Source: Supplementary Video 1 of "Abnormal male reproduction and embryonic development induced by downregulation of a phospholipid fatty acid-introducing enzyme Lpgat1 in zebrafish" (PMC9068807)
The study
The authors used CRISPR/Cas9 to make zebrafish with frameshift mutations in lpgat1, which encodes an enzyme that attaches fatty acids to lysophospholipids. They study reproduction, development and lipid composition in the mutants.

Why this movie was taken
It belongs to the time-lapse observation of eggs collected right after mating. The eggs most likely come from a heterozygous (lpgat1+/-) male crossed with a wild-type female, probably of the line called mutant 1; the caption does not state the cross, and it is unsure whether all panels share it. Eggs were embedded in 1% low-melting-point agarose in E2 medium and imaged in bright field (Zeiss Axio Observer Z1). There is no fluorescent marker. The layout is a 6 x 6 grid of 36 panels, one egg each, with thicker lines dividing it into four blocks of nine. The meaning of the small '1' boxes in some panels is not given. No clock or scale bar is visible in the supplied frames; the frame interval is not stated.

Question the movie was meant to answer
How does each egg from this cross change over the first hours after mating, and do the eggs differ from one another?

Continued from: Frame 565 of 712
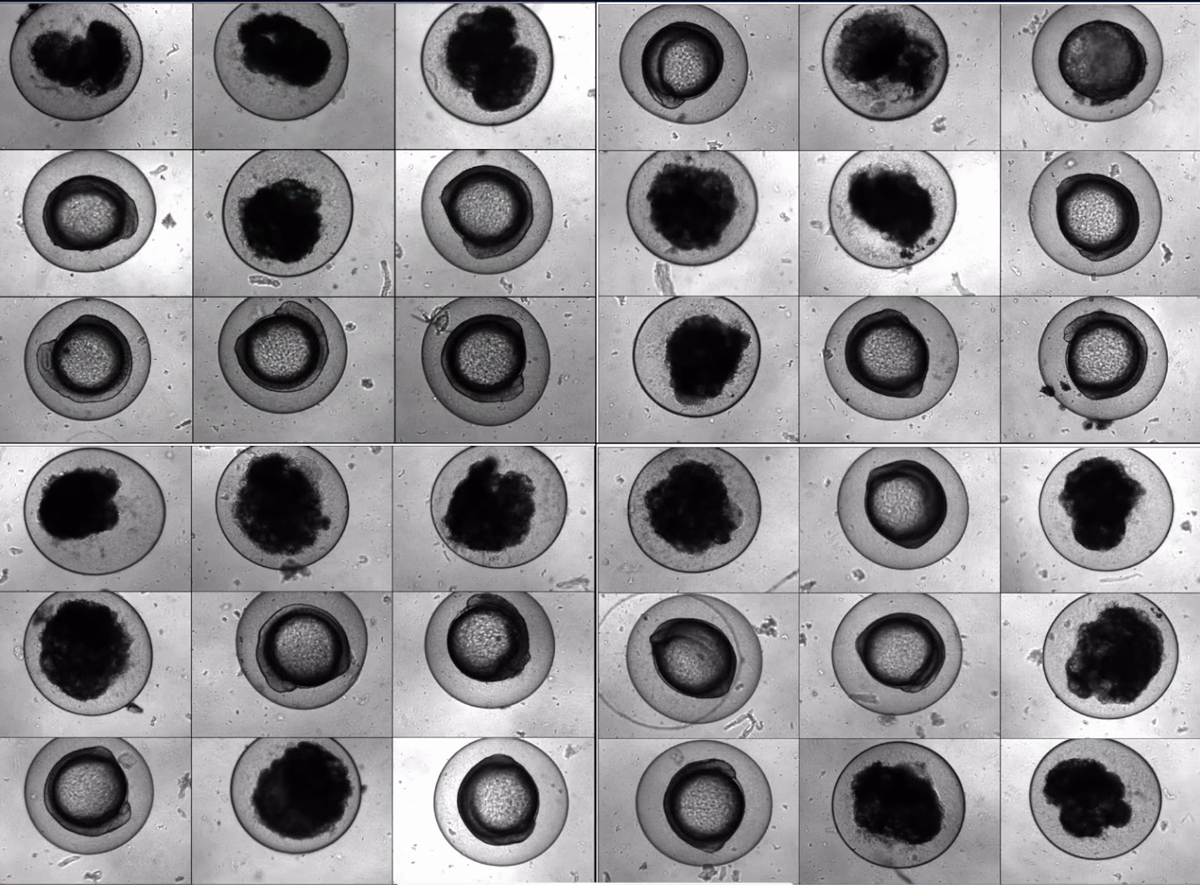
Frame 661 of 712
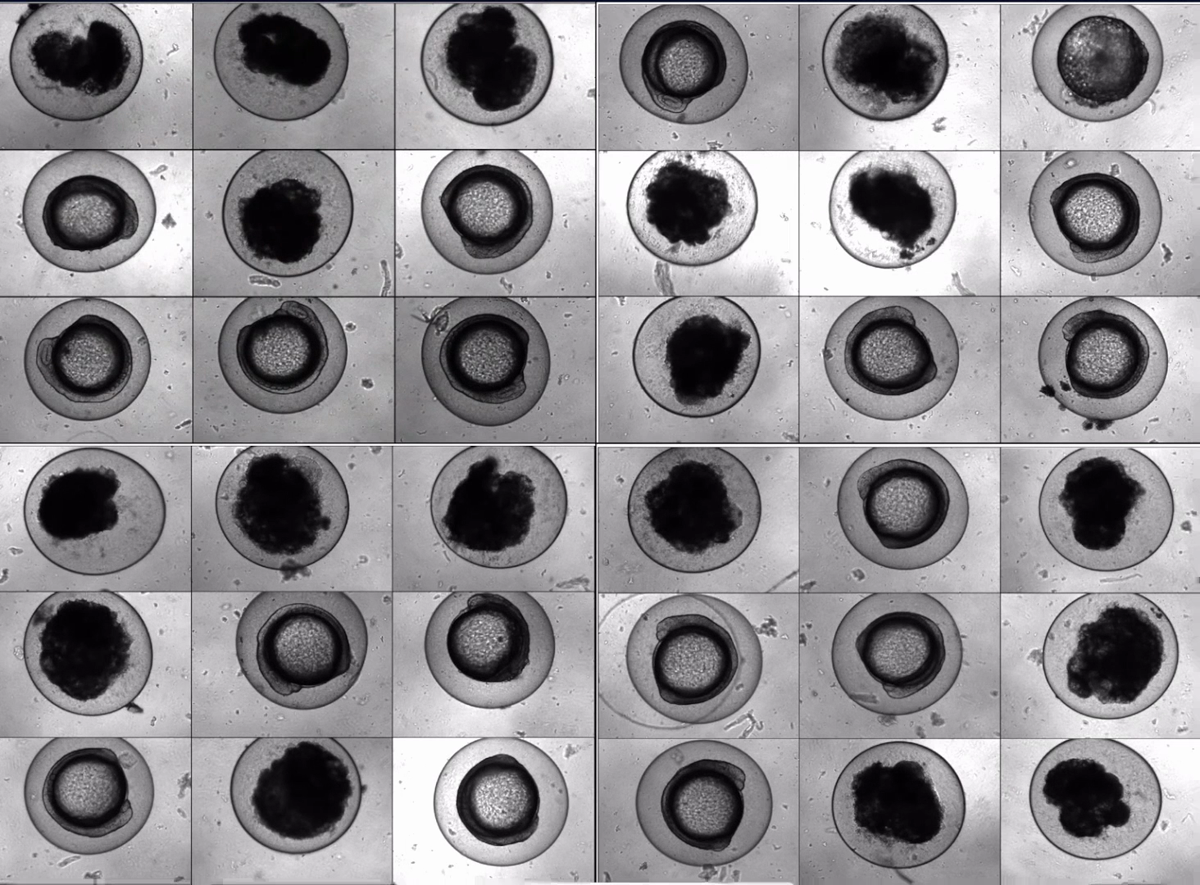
The surviving embryos are enlarging and shaping the two ends of the body axis, probably during early segmentation. In the fifth embryo of the third row and the fourth-row survivor, the lobes slowly become larger, paler and more sharply outlined, as expected when converging cells and early organ shaping build up the head and tail. Nested contours inside a few lobes, such as the lower one in the top-row embryo, could be an optic primordium, but neither this nor somites can be identified securely.

The fourth embryo of the fifth row loses its oblique band and clears its yolk within about eight frames, with lobes then visible at its edge. Growth elsewhere is much slower, so this is probably another roll onto the side, supporting that explanation for clearing.

All 17 embryos survive. The mottled top-row egg forms no axis; it swells slightly, its dark rim thins and its contents break into coarse, bright globules, probably slow yolk and cortical degeneration, although it has not burst. Most panels stop showing new images between about frames 590 and 635, the last at the upper right by about 660, so this interval holds less development than its length suggests and the late stillness is not arrest.

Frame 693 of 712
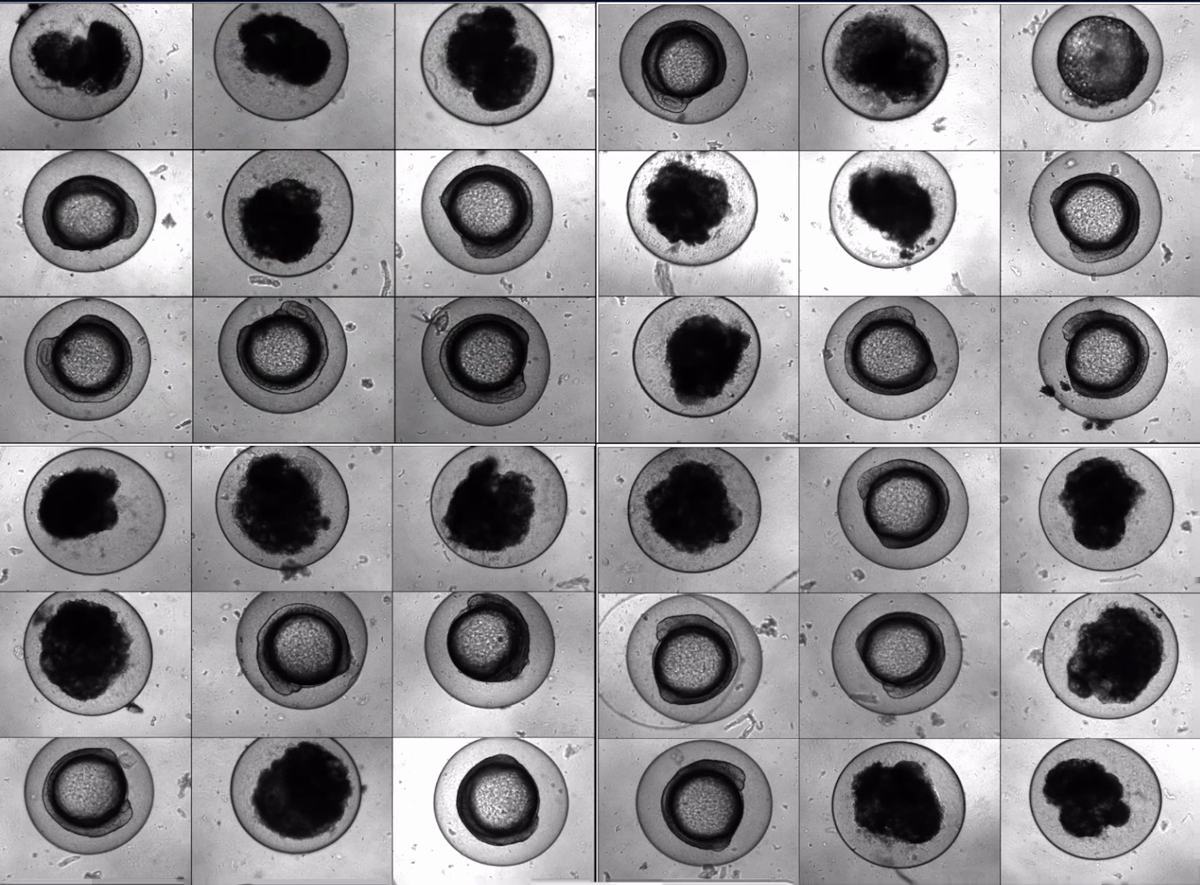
The system does not visibly change over this interval. All 17 embryos keep the same head and tail lobes and the same yolk outline, the 18 clotted eggs keep their shapes, and the mottled top-row egg stays unburst and without an axis. Each panel is holding its final image by now, so this stillness says nothing about whether the embryos went on developing.

The eggs' outcomes therefore stand as before: 17 formed an axis and 19 did not. A heterozygous father would make about half his sperm mutant, but a near-even split does not show that mutant sperm failed. Sperm number or function, mating success, egg quality and selection of panels could give similar numbers, and only genotyping the surviving embryos would test the link.

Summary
A zebrafish egg starts as one large cell, and its survival depends on whether it becomes a cellular embryo. At frame 1, 35 of 36 eggs are intact and nearly all activated; one has burst. Caps shift once the panels start to play (frames 33-47), probably as eggs roll. Dark rims thicken by frames 90-213, from about a fifth to a third of the radius, probably as a blastoderm margin passes the equator around mid-epiboly. All 17 rimmed eggs survive: the yolk hazes, the first outlines lengthen by frame 389, nearly all by 477, and head and tail lobes stand out from 565 to about 635. This fits epiboly, then convergence and extension, into probable early segmentation. In the other 19, 18 surfaces fail abruptly and yolk spills and clots, probably because an undivided or arrested egg relies on its original membrane and cortex. Burst eggs number 7 by frame 155, 9 by 213, 14 by 301, 17 by 389 and 18 by 477; one mottled egg never bursts. Frames 661-693 are held final images. The interval is unstated, but these late stages normally take roughly 10-13 hours at 28.5 °C.

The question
Partly answered. The movie clearly shows that the eggs differ: 17 build a body axis, while 19 form none and 18 of those collapse. Frames 90-301 show the divergence, 389-477 the proof of development, and 565-635 the final outcome. It does not show the first hours: no cleavage furrow or individual cell is resolved, and cleavage may have preceded the recording. If the rim marks mid-epiboly and frames are evenly spaced, the time from start of play to the rim (about 55-160 frames) is too short beside the time from rim to lengthening (about 300) to begin at one cell, so the embryos were probably already blastulae. The failed eggs could be unfertilised or early-arrested. Nor does the movie show why they differ. If the father is heterozygous, about half his sperm should be mutant, but ordinary infertility, egg quality or panel selection could give a similar split. Genotyping survivors and controls is needed.

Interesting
1. Fate is largely visible at frame 1. All 17 future embryos are darker than 70% of their background (0.44-0.69), and of the 18 intact non-developers all but three are paler (0.72-0.88). Viewing angle changes this look, but the shading may be a cellular blastoderm. Moderately confident, since I compared in hindsight. Test: score frame 1 blind and stain sibling eggs for nuclei.

2. Eight pale eggs roll to show a cap, in several a smooth clear dome, within about 40 frames (93-131), yet burst at widely different times, from about 131 to 393. The dome is probably an undivided blastodisc, so these are likely unfertilised; in other work unfertilised eggs still resemble one cell at 3 hours (PMC8762341). What sets the burst time is a guess: cortical strength or osmotic balance. Test: vary medium osmolarity and compare deliberately unfertilised eggs from the same females.

3. The mottled top-row egg stays unburst while its rim thins, coarse globules appear and its diameter grows by about 12%, as in a fourth-row egg that swelled slowly before bursting. It was dark at frame 1 like the future embryos, so it may be a fertilised embryo that arrested, or an unusually tough unfertilised egg. Low confidence. Test: nuclear staining and genotyping for paternal DNA.

4. Embryos differ in stage by block: the rim appears at about frames 89-129 at the upper left but 169-205 at the lower right, while playback starts differ by only about 15 frames. Different ages at the start or different growth rates could explain it. Test: the collection and recording times.

